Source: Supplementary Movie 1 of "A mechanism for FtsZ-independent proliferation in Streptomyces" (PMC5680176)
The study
Streptomyces are bacteria that form a mycelium of thread-like cells (hyphae). In most bacteria the tubulin-like protein FtsZ directs the building of the wall that divides a cell. The authors deleted ftsZ in Streptomyces venezuelae and use time-lapse microscopy in microfluidic chambers to compare mutant and wild type.

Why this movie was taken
It is part of the basic description of the mutant. The movie's own description does not name the strain; the text cites it for the ftsZ-null mutant. Mechanically broken mycelial fragments were loaded into a CellASIC ONIX chamber with flowing GYM medium, about 32 °C. The medium contains 50 µM NADA, a fluorescent D-amino acid that labels newly made peptidoglycan (cell wall); it is shown in greyscale, brighter meaning more label. Single panel, ×100 objective, one image every 5 min, 107 frames (about 9 h if every image is shown). No clock or scale bar is visible in the first and last frames.

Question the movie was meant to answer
Where does labelled cell wall appear in the mutant hyphae over time, and is any of it laid down across the hyphae as cross-walls?

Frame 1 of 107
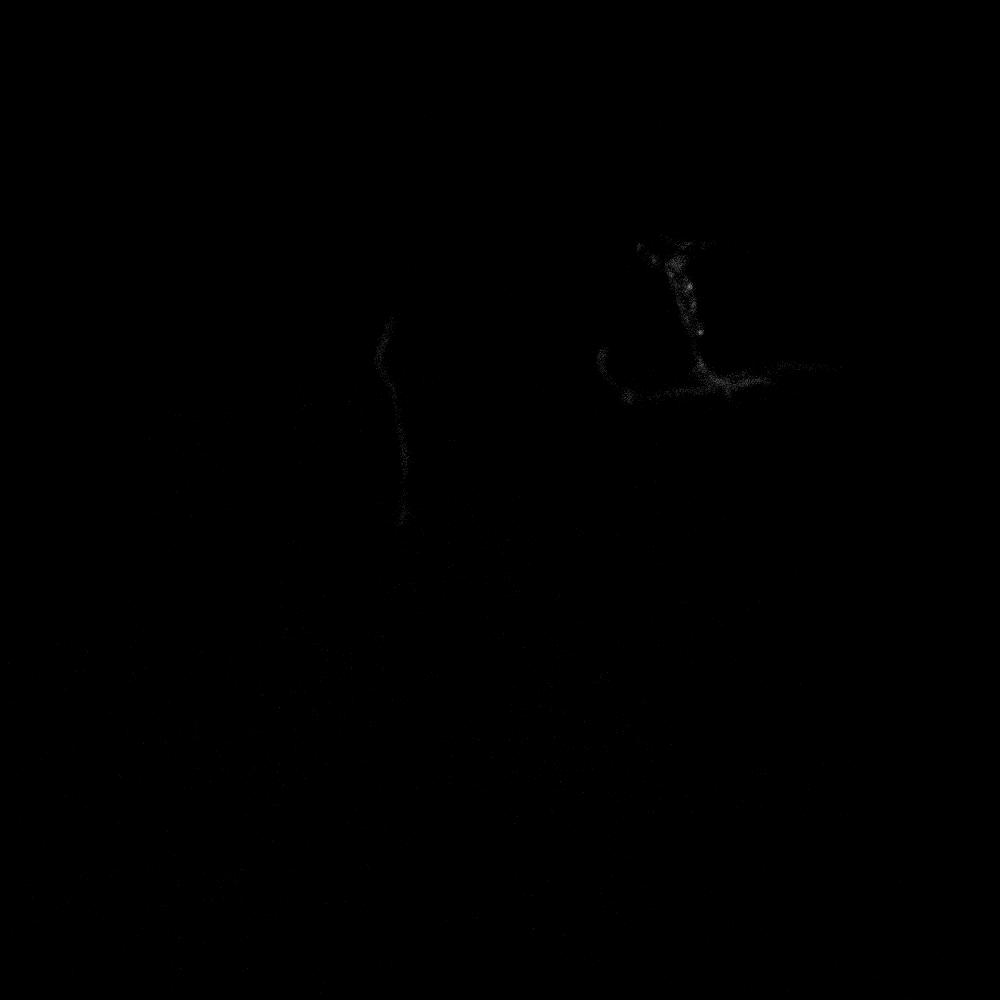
Streptomyces grows as branching hyphae that extend only at their tips. In other work, the protein DivIVA gathers the wall-building machinery at each tip, while the older side walls are largely inert, and new branches arise when DivIVA founds a fresh tip on a side wall. Normal hyphae also lay down occasional FtsZ-dependent cross-walls that split the mycelium into long compartments without separating it. This strain presumably lacks FtsZ, so its hyphae should form one continuous, multi-genome compartment unless another process can build a partition. NADA tests this: transpeptidases swap the fluorescent D-amino acid into peptidoglycan, so growing tips, and any cross-wall under construction, should brighten.

At the start, two sheared fragments have taken up very little label, visible clearly only after strong brightening. One is a thin, unbranched hypha; the other is branched, with a wider, somewhat brighter segment joined to a thinner hypha. Neither has a bright cap at its ends, so there is no sign yet of strong polar growth. The fragments have probably just met the dye and are recovering from breakage. The patchy signal along them is too weak and grainy to count as cross-walls, and breakage sites or overlapping hyphae could explain the brighter spots.

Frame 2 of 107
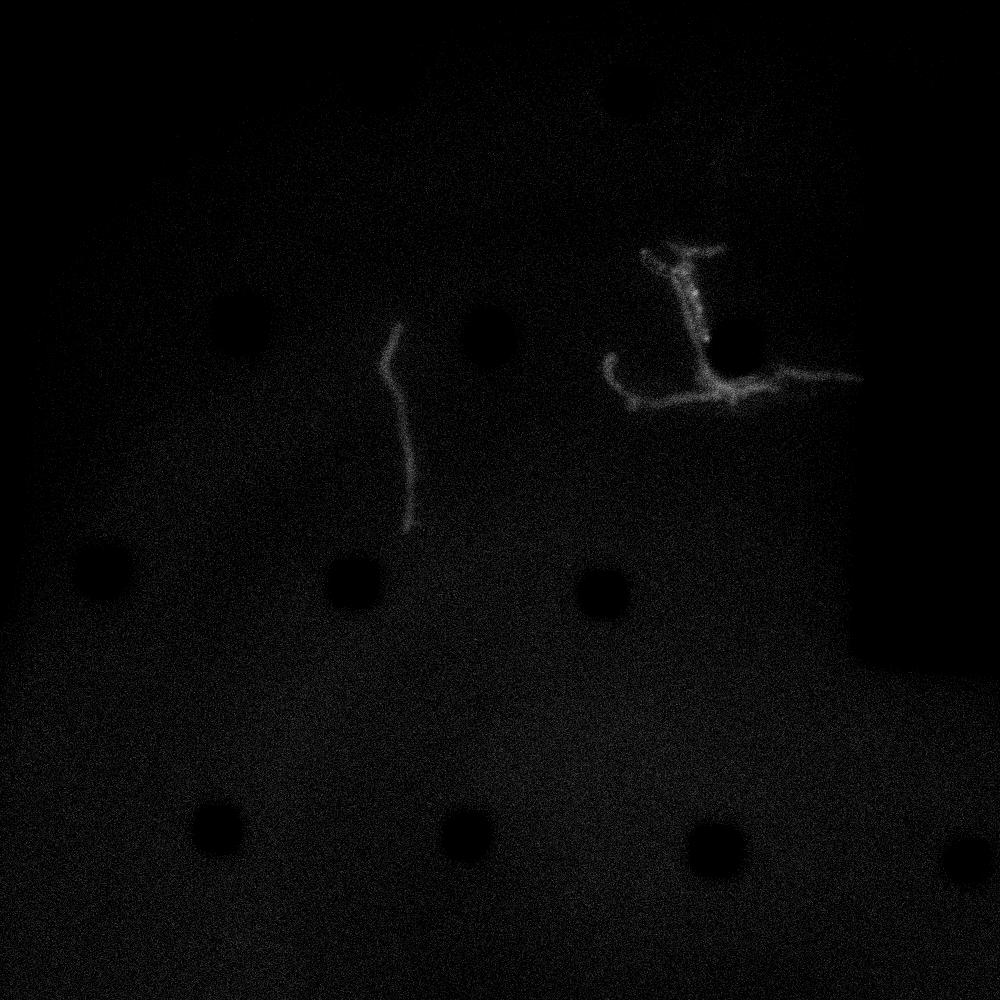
NADA has now reached the fragments: the surrounding medium glows faintly, with the chamber's pillars and solid wall dark where they exclude it, and the hyphae stand out above it along their whole length. Both fragments keep the same outline and the ends have not measurably advanced, so within about five minutes the label has risen without visible growth.

Even labelling without bright tip caps suggests that the dye is mostly being exchanged into existing side wall, probably by L,D-transpeptidases, which in other bacteria can swap D-amino acids into old peptidoglycan. Loosely bound dye, or the added glow of the medium, could also contribute. Tip-directed synthesis has therefore not visibly resumed.

The wider segment now shows brighter edges around a dimmer middle, so it could be one broad hypha with labelled walls or two hyphae lying side by side. The bright spots along one edge were already present and do not span the hypha, so there is still no convincing cross-wall.

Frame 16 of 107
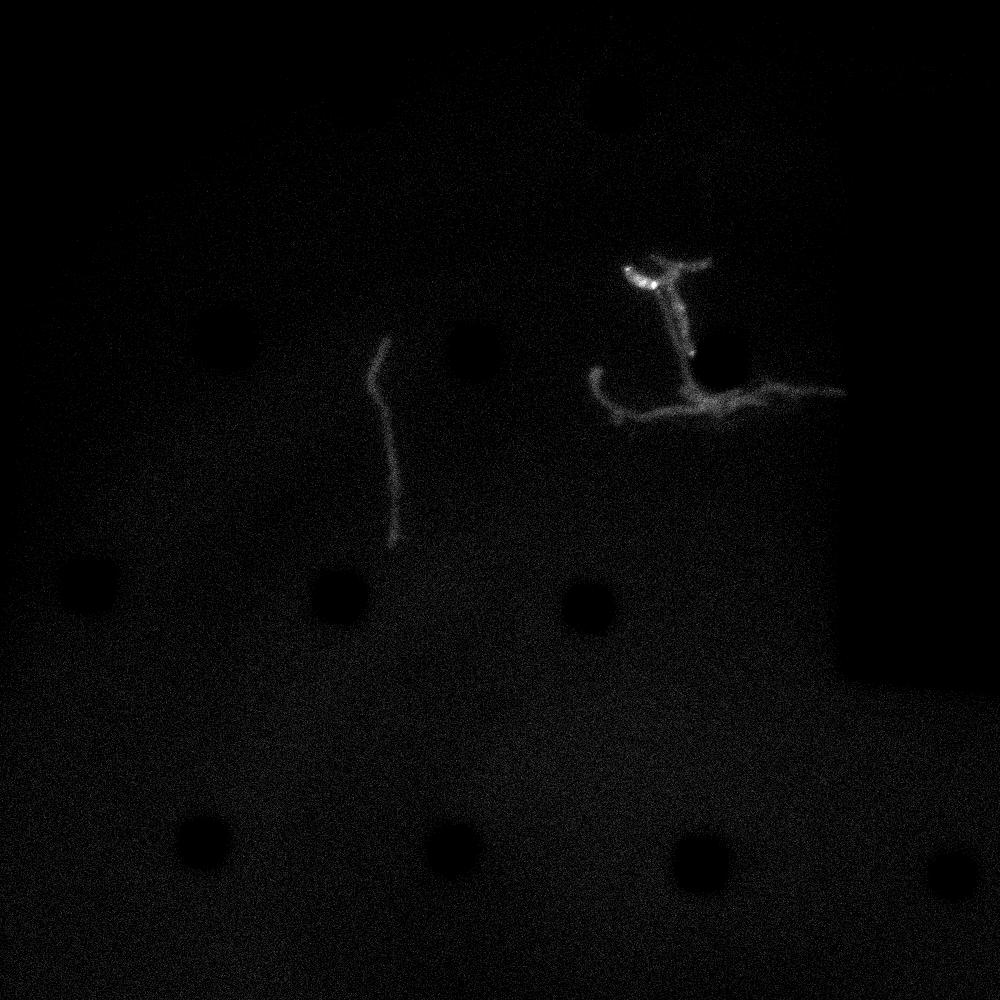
One short stub, beside the branch point at the end of the wider segment, abruptly fills with NADA, while the rest of both fragments stays quiet. Over the first hour the stub brightens slowly, and by about 60 minutes a compact spot sits where it meets the branch point. Within the next five minutes its label roughly doubles along its whole length, then holds steady, and it does not lengthen. So sudden and uniform a rise is hard to explain by wall building alone. A failing membrane that lets dye bind inside is at least as likely as a burst of wall repair or sealing; continued growth of the stub would argue for synthesis.

Elsewhere the hyphae neither grow nor gain label over 70 minutes, so the earlier idea that both fragments were recovering looks doubtful. Without cross-walls, one break could drain a whole hypha, and much of this may be dead wall that bound dye passively. The bright foci at the stub's free end and near its base could be wall plugs, partial cross-walls, nascent tips or collapsed contents that hold dye; none clearly spans the hypha.

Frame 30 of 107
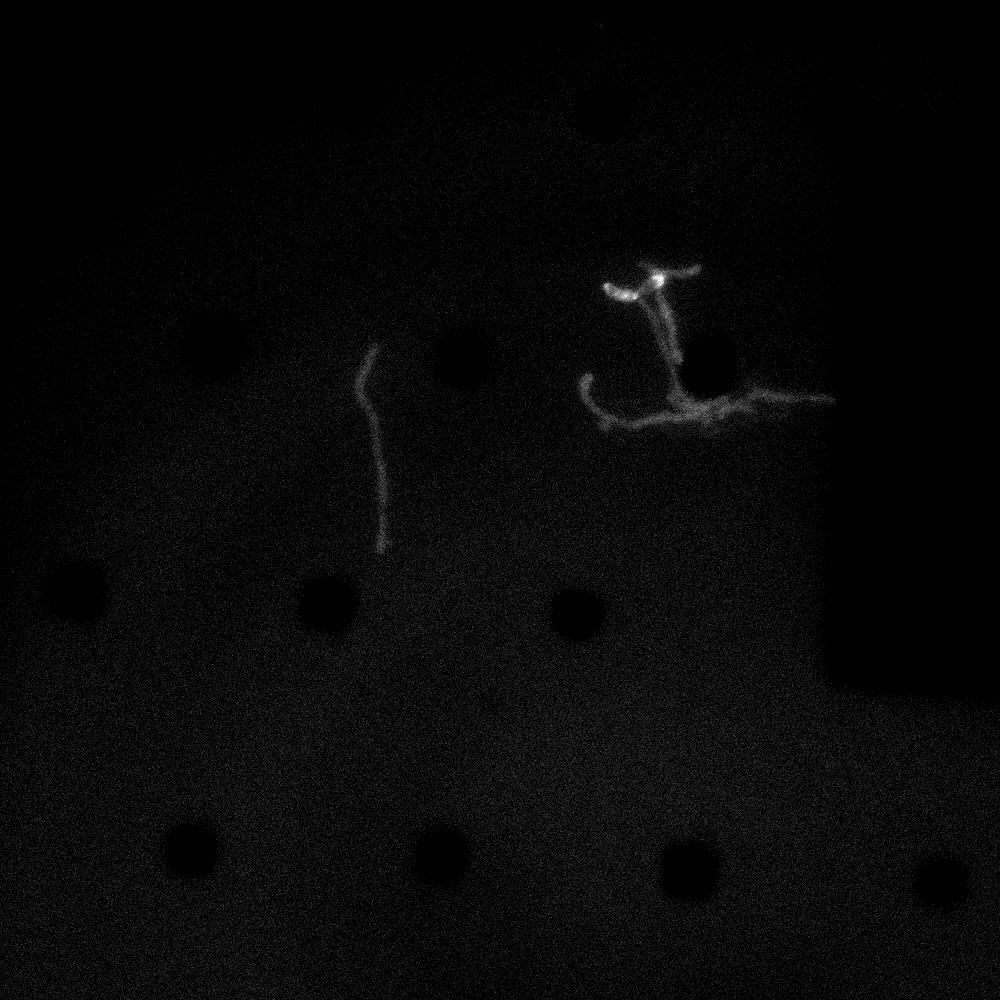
A new and separate site of probable wall synthesis has switched on at the branch point, close to the stub. For about the first half hour NADA barely changes there; it then creeps up, and within the last 20 minutes or so a compact focus becomes one of the brightest spots in the mycelium. So local a gain points to wall-building enzymes recruited to one place, perhaps a plug sealing the end of a surviving compartment, an FtsZ-independent partition or a nascent tip. It does not resolve into a band across the hypha, so it is not yet a convincing cross-wall.

The wider segment is now parting at its upper end into two thin hyphae, which settles that it was a pair lying side by side. The stub keeps its unchanged length but has shifted by about one width of an old hypha, and a dim link spans the widening gap between it and the focus. The link's compartment may be pushing them apart, though simple bending is possible. The stub's own label slowly declines, as expected if it was filled with dye rather than growing. Elsewhere both fragments neither grow nor gain label.

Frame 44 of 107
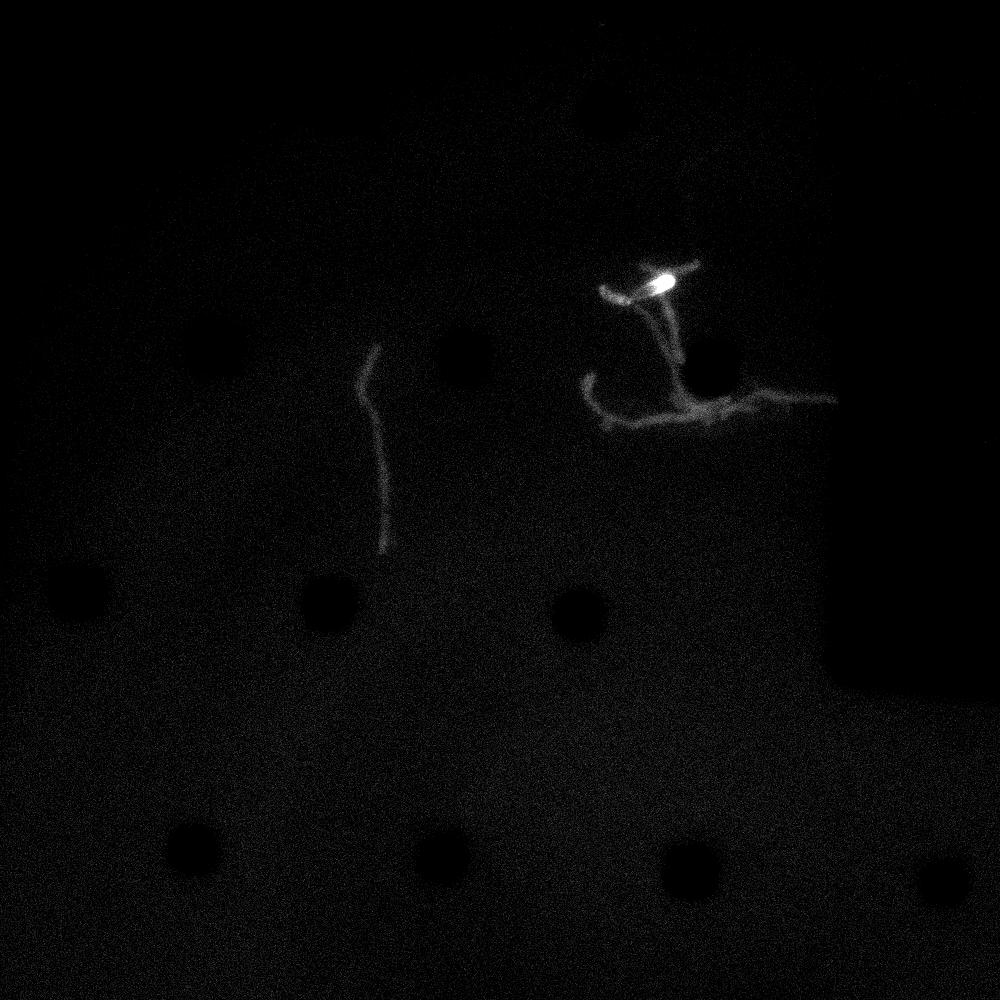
The branch-point focus is turning into a growing tip. Over about 70 minutes it intensifies, thickens and roughly doubles in length. At first it spreads back along the dim link toward the stub while its front stays put; only in the last 20 minutes or so does the front advance, by about one width of the old hyphae. NADA is strongest toward the leading end and fades back along a link that tapers to the stub, as expected if DivIVA now holds the wall-building enzymes at the front and the new wall is being built wider than the old hypha.

This directional outgrowth weakens the idea that the focus is only a plug, partition or leak. The living compartment probably lies in the short link between stub and focus, and it grows away from the stub; overlapping old hyphae hide which of them it belongs to. The stub itself has not grown and its label has dimmed, so it is probably a dead or leaky neighbour, with transient repair less likely.

No distinct cross-wall is visible, but the brightest part is saturated and could hide one. The remaining hyphae still neither grow nor gain label, so they are probably inactive.

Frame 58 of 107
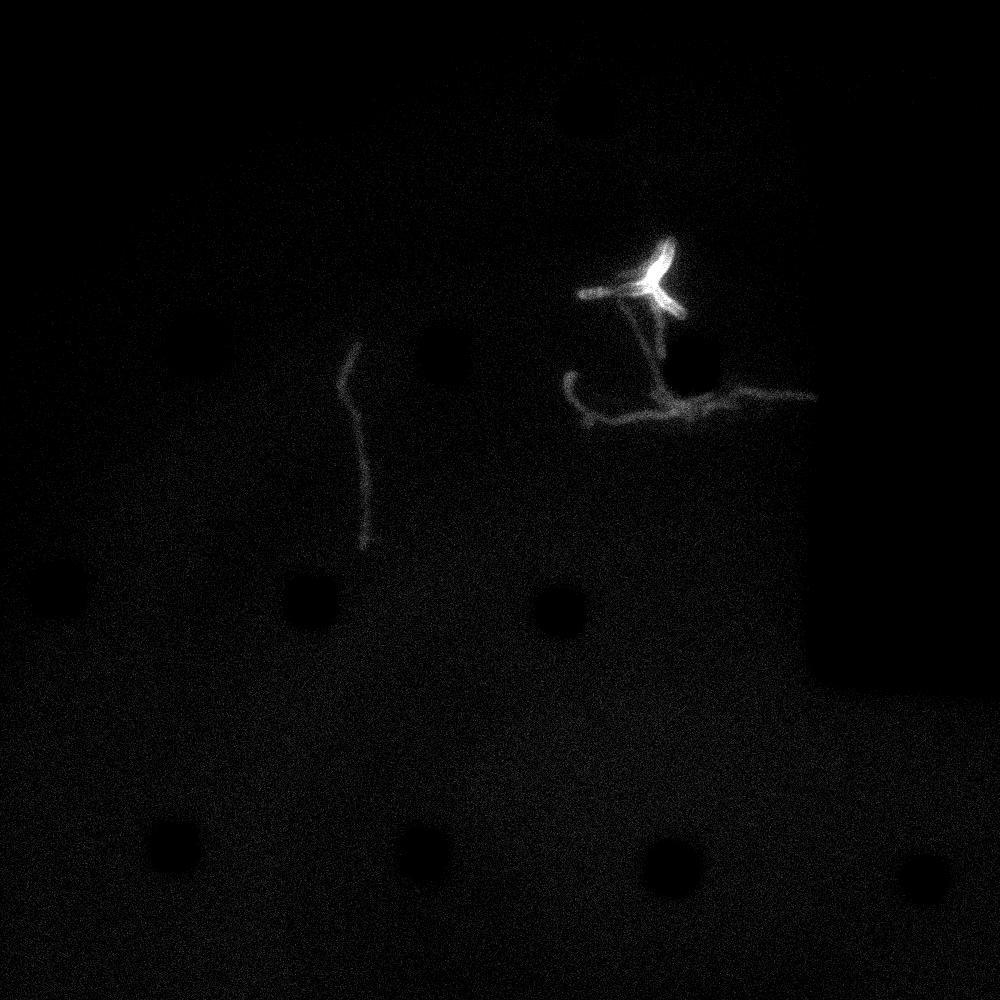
The regrowing hypha has forked, so it now has two growing ends where there was one. For roughly the first half hour the outgrowth widens into a wedge more than it advances. Two arms then emerge from about where its tip had been and extend over the last half hour to a few hyphal widths each. DivIVA clusters probably split or formed anew near a stalled tip; in other work, the kinase AfsK can disperse the apical DivIVA cluster and provoke such multiple branching.

NADA now peaks at the fork and falls toward both ends, whose edges outshine their centres, as labelled side walls would. The fork probably retains label from its slow phase, while the faster-extending arms have had less time to accumulate it; overlap may add brightness. One arm runs along an older thin hypha, so part of its signal could be shared.

The stub straightens without lengthening, and its patchy label does not resolve into cross-walls. None is visible in the arms either, though the saturated fork could conceal one. Other hyphae remain inactive.

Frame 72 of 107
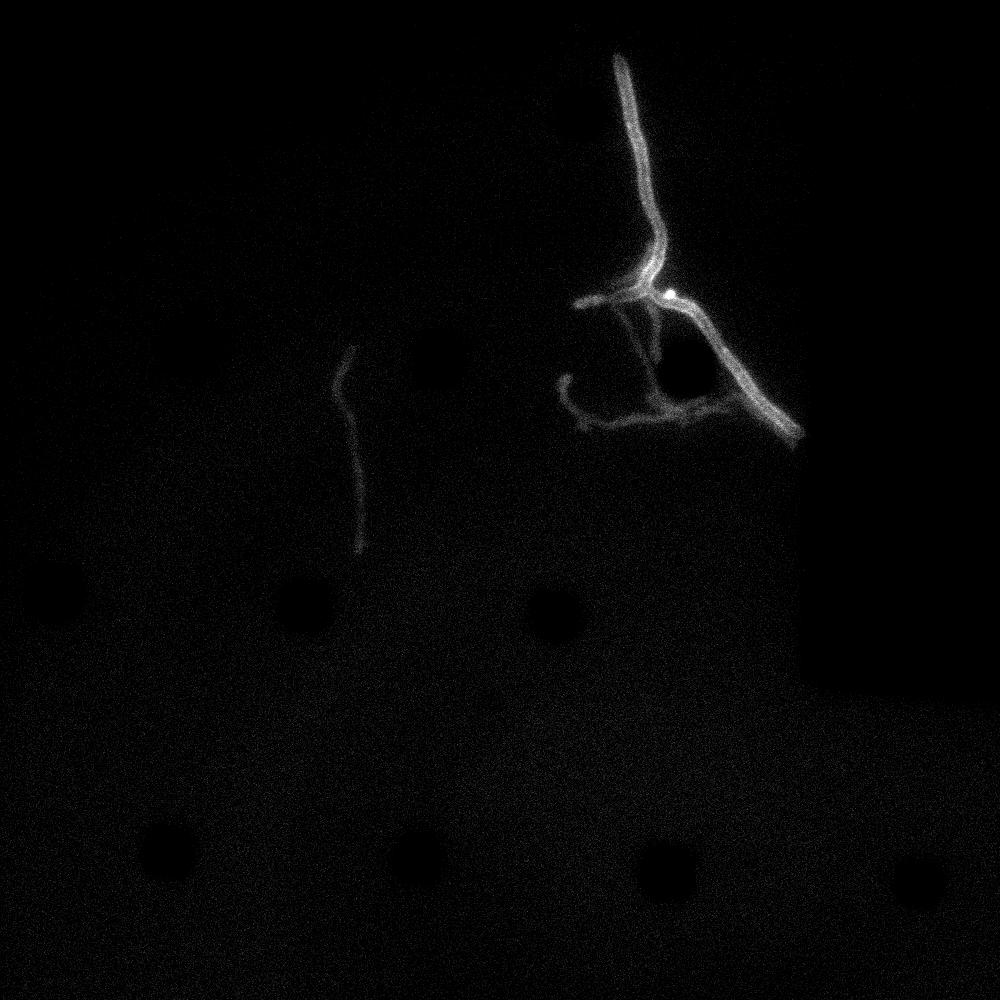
Both arms are now committed polar hyphae, and the mycelium is in sustained growth. In 70 minutes the upper arm adds about 12 to 13 hyphal widths and the lower about 11. The upper tip's pace rises about two and a half times over the first 50 minutes before steadying. Probably the resealed compartment has rebuilt its turgor and precursor supply, and two DivIVA-led tips now draw on it. The lower arm curves past the pillar and reaches the chamber wall, displacing an inert older hypha.

NADA lights the side walls as two parallel edges, while the tips stay slightly dimmer. Fresh wall may have had little exposure, or L,D-transpeptidases may add most label behind the tip. The fork has dimmed through stretching, turnover or bleaching, and no band clearly crosses where saturation could earlier have hidden one, although an old hypha still overlaps the mouth of the link.

Within the last five minutes, an intense compact focus appears on the outer flank of the lower arm, near the fork. It suggests a nascent branch more than a cross-wall, though a local wall plug or leakage remains possible. A fainter fixed spot lies midway along that arm, also without clearly spanning it.

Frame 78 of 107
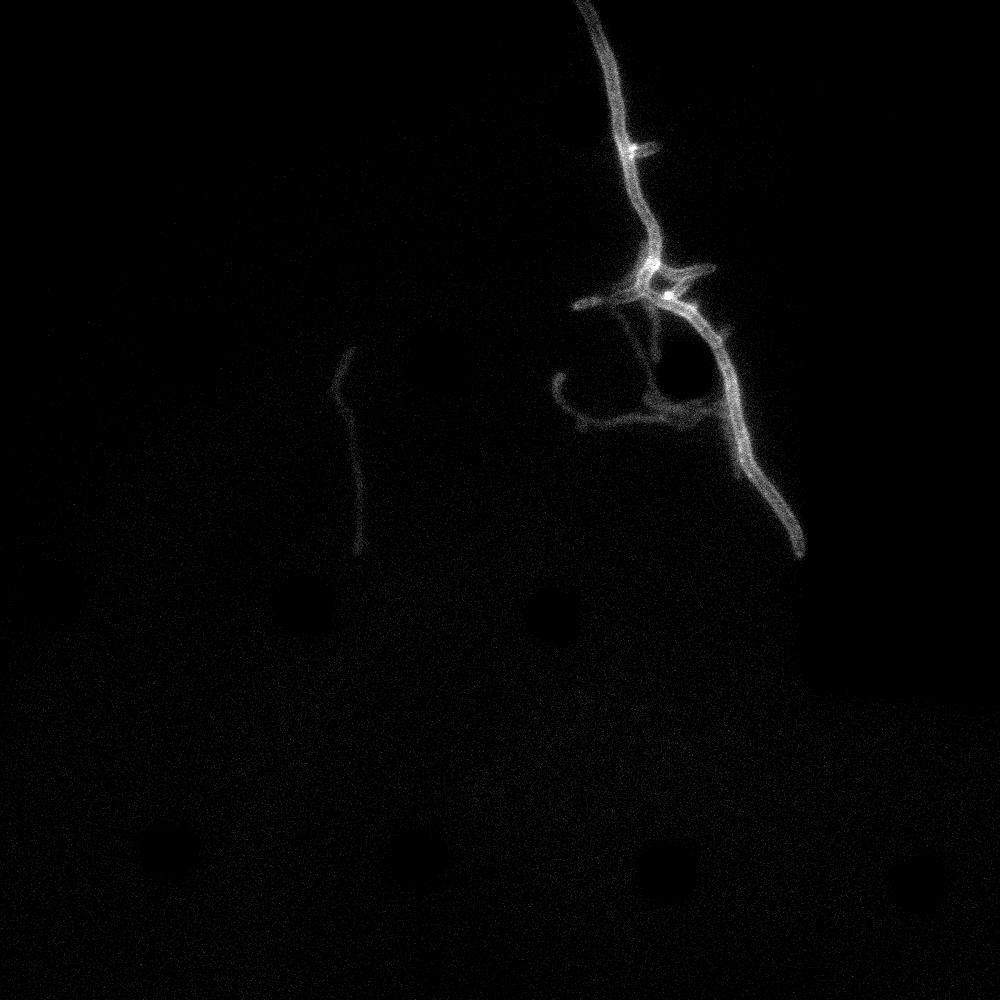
The mycelium has begun lateral branching, adding new growing ends behind its two established tips. The focus I favoured as a nascent branch gives rise to a spur only late in these 30 minutes. Another focus, on the upper arm, appears early and sprouts a side branch about 15–20 minutes later. A spur also emerges from the upper arm beside the fork and converges with the one from the lower arm; a small bump farther along that arm is probably another start. New DivIVA clusters likely recruit wall synthesis to these sites before turgor pushes out a tip.

The strongest NADA stays at the branch bases rather than riding on the dimmer new tips. It could be a thickened collar left by branch founding or an FtsZ-independent partition beginning at the junction; no complete crossing band resolves.

The upper tip leaves view. The lower tip advances about eight hyphal widths along the chamber wall while its shaft bows, consistent with turgor-driven growth against an obstacle. The older hyphae remain inactive.

